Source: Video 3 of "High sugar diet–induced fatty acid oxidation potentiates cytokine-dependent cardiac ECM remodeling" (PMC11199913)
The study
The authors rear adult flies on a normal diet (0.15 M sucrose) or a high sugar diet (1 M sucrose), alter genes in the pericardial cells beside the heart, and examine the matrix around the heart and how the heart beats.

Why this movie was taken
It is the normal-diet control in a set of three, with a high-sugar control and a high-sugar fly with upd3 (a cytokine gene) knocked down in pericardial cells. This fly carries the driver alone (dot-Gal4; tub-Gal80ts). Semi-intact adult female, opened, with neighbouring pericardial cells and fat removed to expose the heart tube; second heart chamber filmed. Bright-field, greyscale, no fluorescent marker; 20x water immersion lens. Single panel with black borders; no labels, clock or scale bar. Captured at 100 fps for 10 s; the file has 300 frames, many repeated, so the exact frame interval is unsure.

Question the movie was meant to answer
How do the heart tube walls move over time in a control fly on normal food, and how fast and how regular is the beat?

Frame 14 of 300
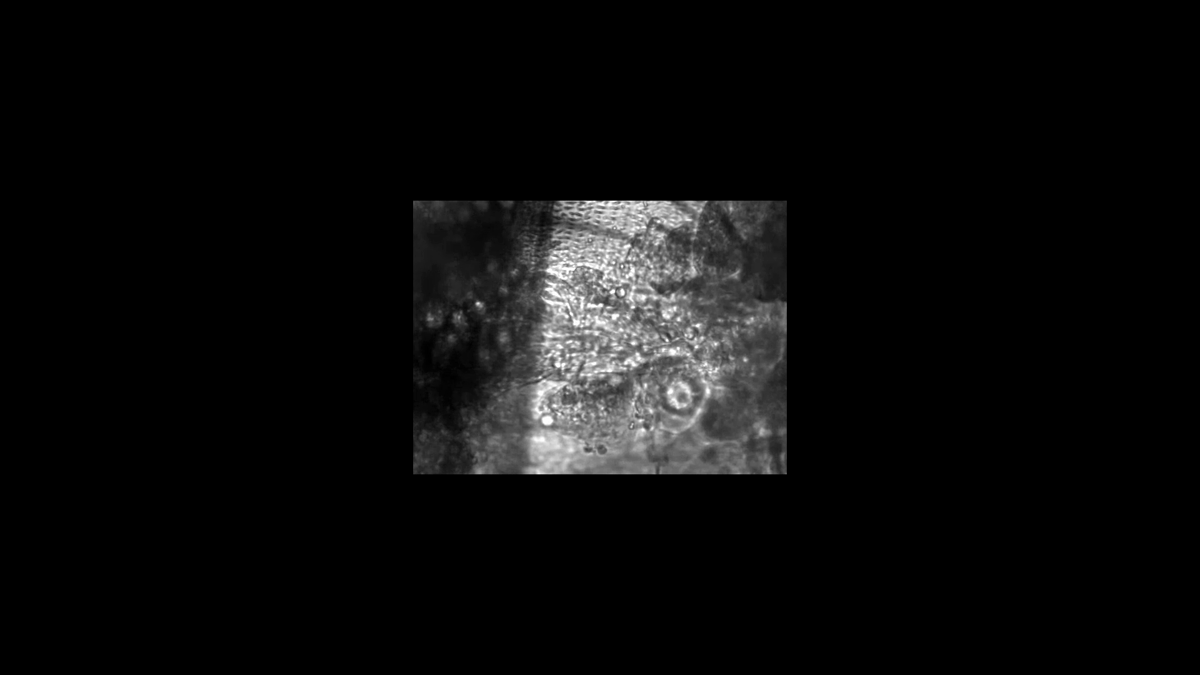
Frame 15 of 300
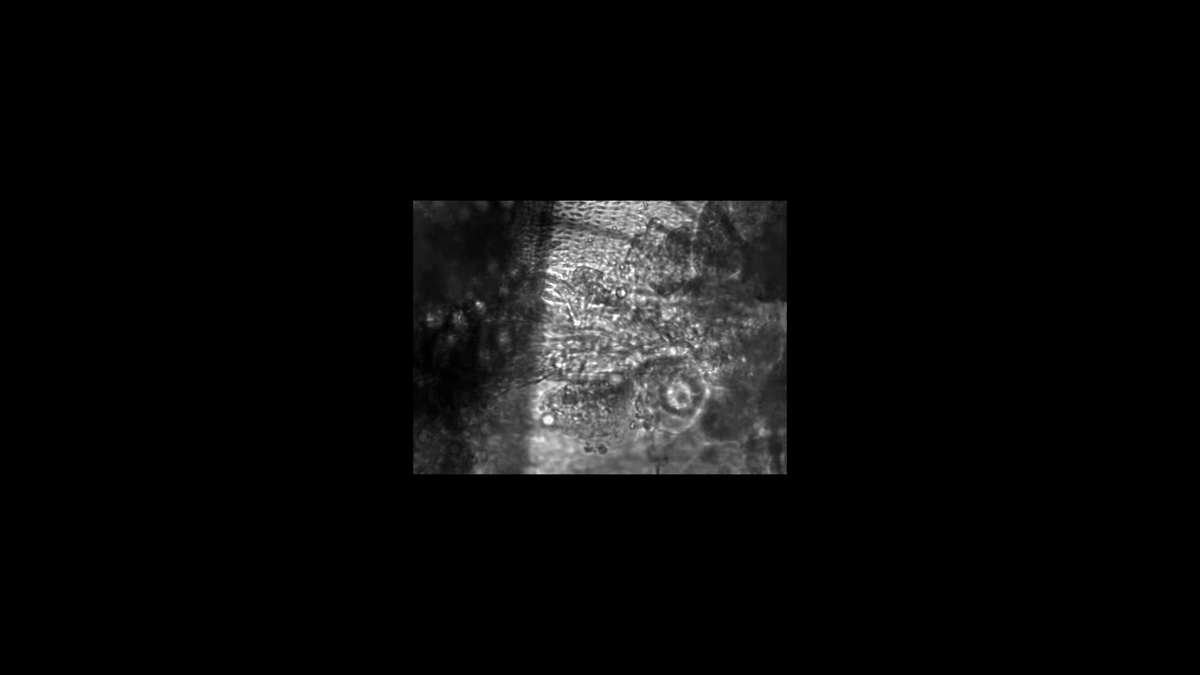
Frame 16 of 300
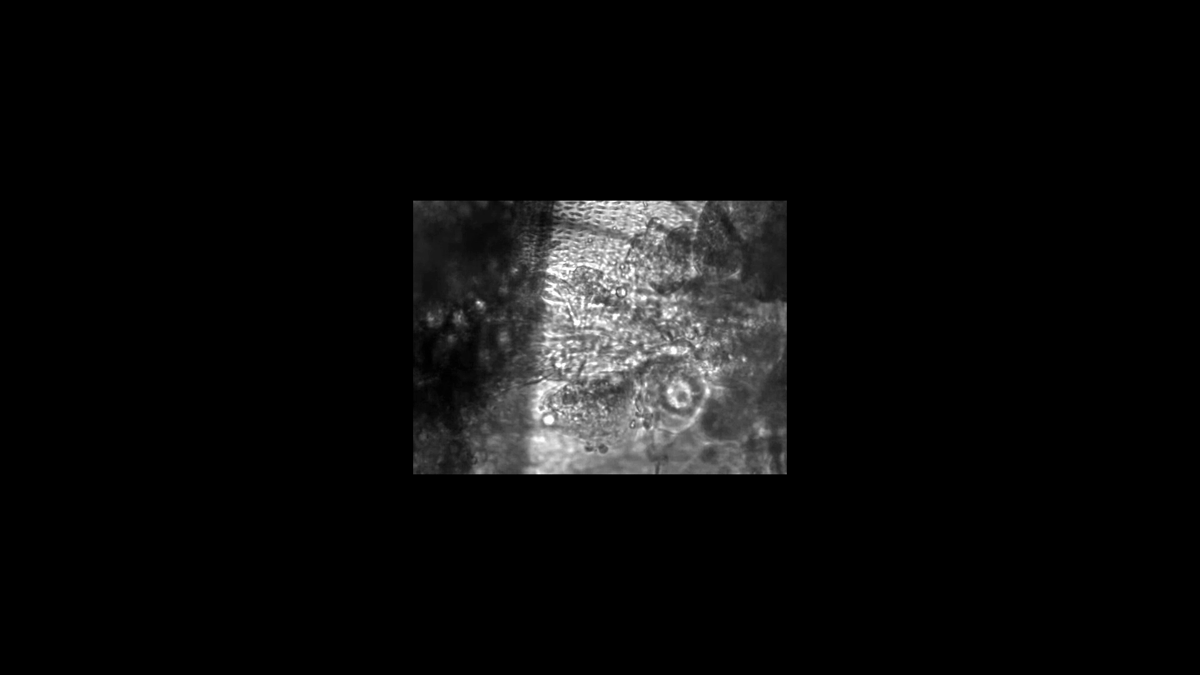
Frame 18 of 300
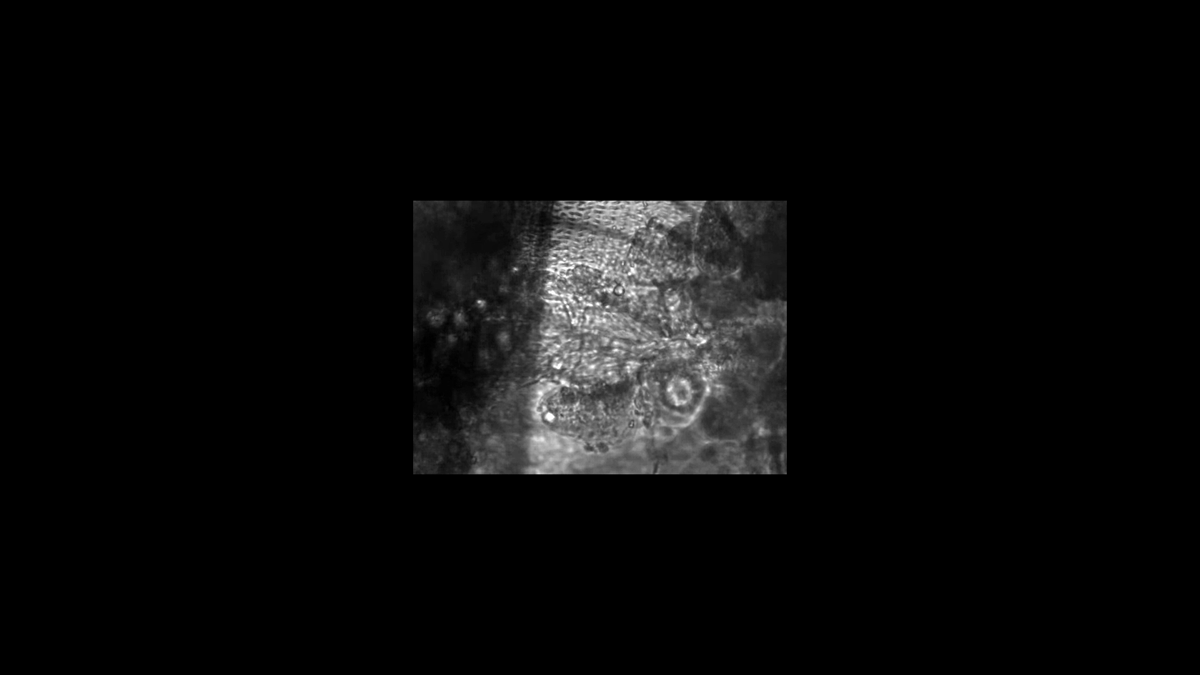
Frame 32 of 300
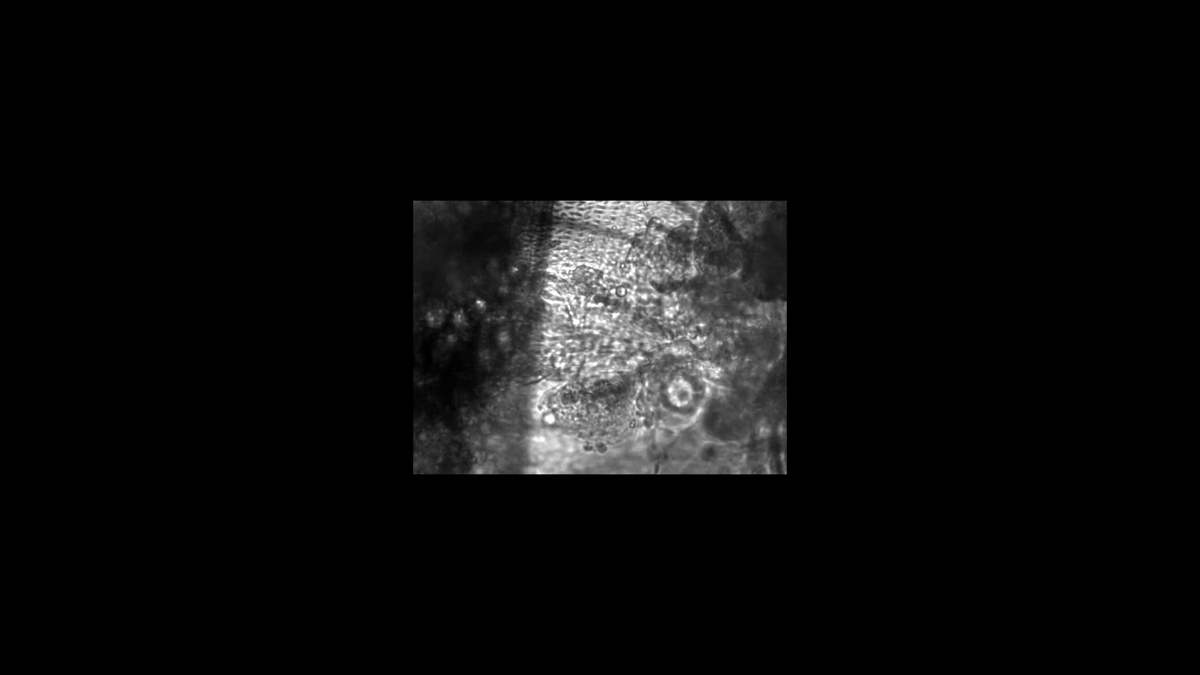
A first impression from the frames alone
Tissue over the heart follows a loop each beat: crosswise motion leads and lengthwise motion lags, in both stroke and return. Seen in frames: at stroke onset (13, 77) the droplet has made most of its crosswise excursion but only about half of its lengthwise one. In late-stroke frames (15, 95, 145) the lengthwise slide finishes. At release (16, 64) the crosswise displacement starts to fall first, and in early return (65, 81, 98, 114) the droplet still keeps much of its lengthwise displacement. The outward and return paths therefore seem to differ, and the loop recurs between beats. Displacements were judged by eye from the sheets and are small. Established: the fly heart has circular myofibrils and a separate ventral longitudinal muscle layer. Inference: circular squeeze may come before lengthwise shortening and end before it, or a contraction wave may reach neighbouring stretches at a different time. This would join two earlier notes, the late lengthwise slide and the sideways swing-back before opening, into one phase lag. A passive viscoelastic lag along one axis is the main alternative.

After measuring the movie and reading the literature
Fly heart tissue returns by a different path
In one opened fly, a droplet and a fibre fold on the beating heart went out and came back along slightly different paths in 17 of 17 beats, because the lengthwise part of the motion relaxed later; the cause is untested.

First, what is missing: no 100 fps original, focus record, calcium signal or beat reversal was available, so every cause below is untested. The crosswise-first rule came out against the first reader in 4 of 4 other movies opened.

When a fly heart beats, material on it need not retrace its steps. In this fly the ring droplet and a fibre fold each looped in the same sense in 17 of 17 usable beats, and lengthwise displacement fell later than crosswise in 15 and 17 of 17, by about 0.4 frame, near 13 ms if the file runs at 30 frames per second. A side pericardial cell and nearby dots looped likewise. Other landmarks did not: 'upper' 8 of 17, far-left spot 5 of 17; the top body-wall muscle looped in 14 of 17 but with opposite lags. Loop maps from odd and even beats agree (r=0.93), and synthetic in-phase motion gives almost no net loop. Its return-lag spread is, however, about ±0.3 frame, and this null did not test the landmark trackers.

The stroke half fails at the named frames. At frame 13 the droplet has covered 57% of its lengthwise and 59% of its crosswise path; at frame 77, 64% and 67%. Over 229 points the stroke lag centres near zero, the return lag at 0.80 frame, with 22% reversed. Only mean mid-heart translation leads crosswise on both strokes.

Displacement includes being dragged by neighbours, so I fitted local strain. In the left and mid heart, lengthwise and crosswise shortening rise together and lengthwise relaxes slightly first, which does not fit longitudinal muscle outlasting a circular squeeze. In the right heart, 11 points show a late lengthwise stretch instead, so synchrony is not general. I infer a tethered tube pulled by unevenly timed neighbours, perhaps with passive tissue lag. Lengthwise half-rise is later to the right, but crosswise timing and lengthwise fall are not ordered. Focus-linked apparent shift remains possible.

In the other four movies 68-85% of points have open paths, without a noise test there; the return lag is negative in V1 and V6, positive in V4, near zero in V5. With one fly per movie, diet cannot be judged.

The paper's opened figures use crosswise M-modes and intervals. The nearest opened paper reports peristaltic waves and lengthwise shortening in larval hearts; what is left is a within-beat path in one adult fly. I score it as a modest, largely expected mechanical detail. Full-rate tracking through a beat reversal would test conduction: the loop sense should flip.

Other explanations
(1) Circular squeeze begins and ends before longitudinal muscle shortening (first reader): about 10%. For: mean mid-heart translation leads crosswise on both strokes. Against: left and mid heart strain is synchronous or reversed; droplet and fold share onset; rule absent in 4 of 4 other movies. Not tested directly.
(2) Passive viscoelastic lag of overlying and side tissue: about 20%, may add to the reading kept. For: largest lags in side tissue, 2.6-3.6 frames, with slow tails. Against: fold on the heart loops in 17/17 beats.
(3) Focus change with uneven light giving apparent shift: about 15%. For: bright spot intensity and contrast change strongly in systole, its fall is near that of x; fold NCC about 0.4. Against: droplet ring stays trackable and lag direction differs by region. Not testable without a z record.
(4) Noise or tracking error for the field as a whole: under 5%, by split-half and synthetic tests; small single-landmark lags are less secure. Few repeated frames.

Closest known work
Nearest opened: PMC3003684 (passages): en-face OCT of larval hearts; peristaltic waves in the dominant form, and in 13 of 60 larvae (22%) periods of lengthwise shortening. Same: sequential contraction and lengthwise motion. Left as new: path and lag of lengthwise against crosswise motion within a beat, in one adult semi-intact fly. PMC10822924 (passages): helical wall muscle, ventral longitudinal layer, alary tethers; no beat kinematics. PMC10744189 (passages): ventral longitudinal muscles, development not timing. PMC7511828 (word search, no match). PMC6224482 seen in search only: tracking method for contracting hearts. Searches cover titles and abstracts only.

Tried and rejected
Single diastolic template failed on the droplet in systole (jumps to search edge); replaced by a two-template track and chained tracking on a beat-averaged movie. Lags for 'upper', 'dots' and ringed cell are noisy where one axis moves little. A wave-direction rule across five movies was looked for and not found. Scale unknown, so no micrometre values.

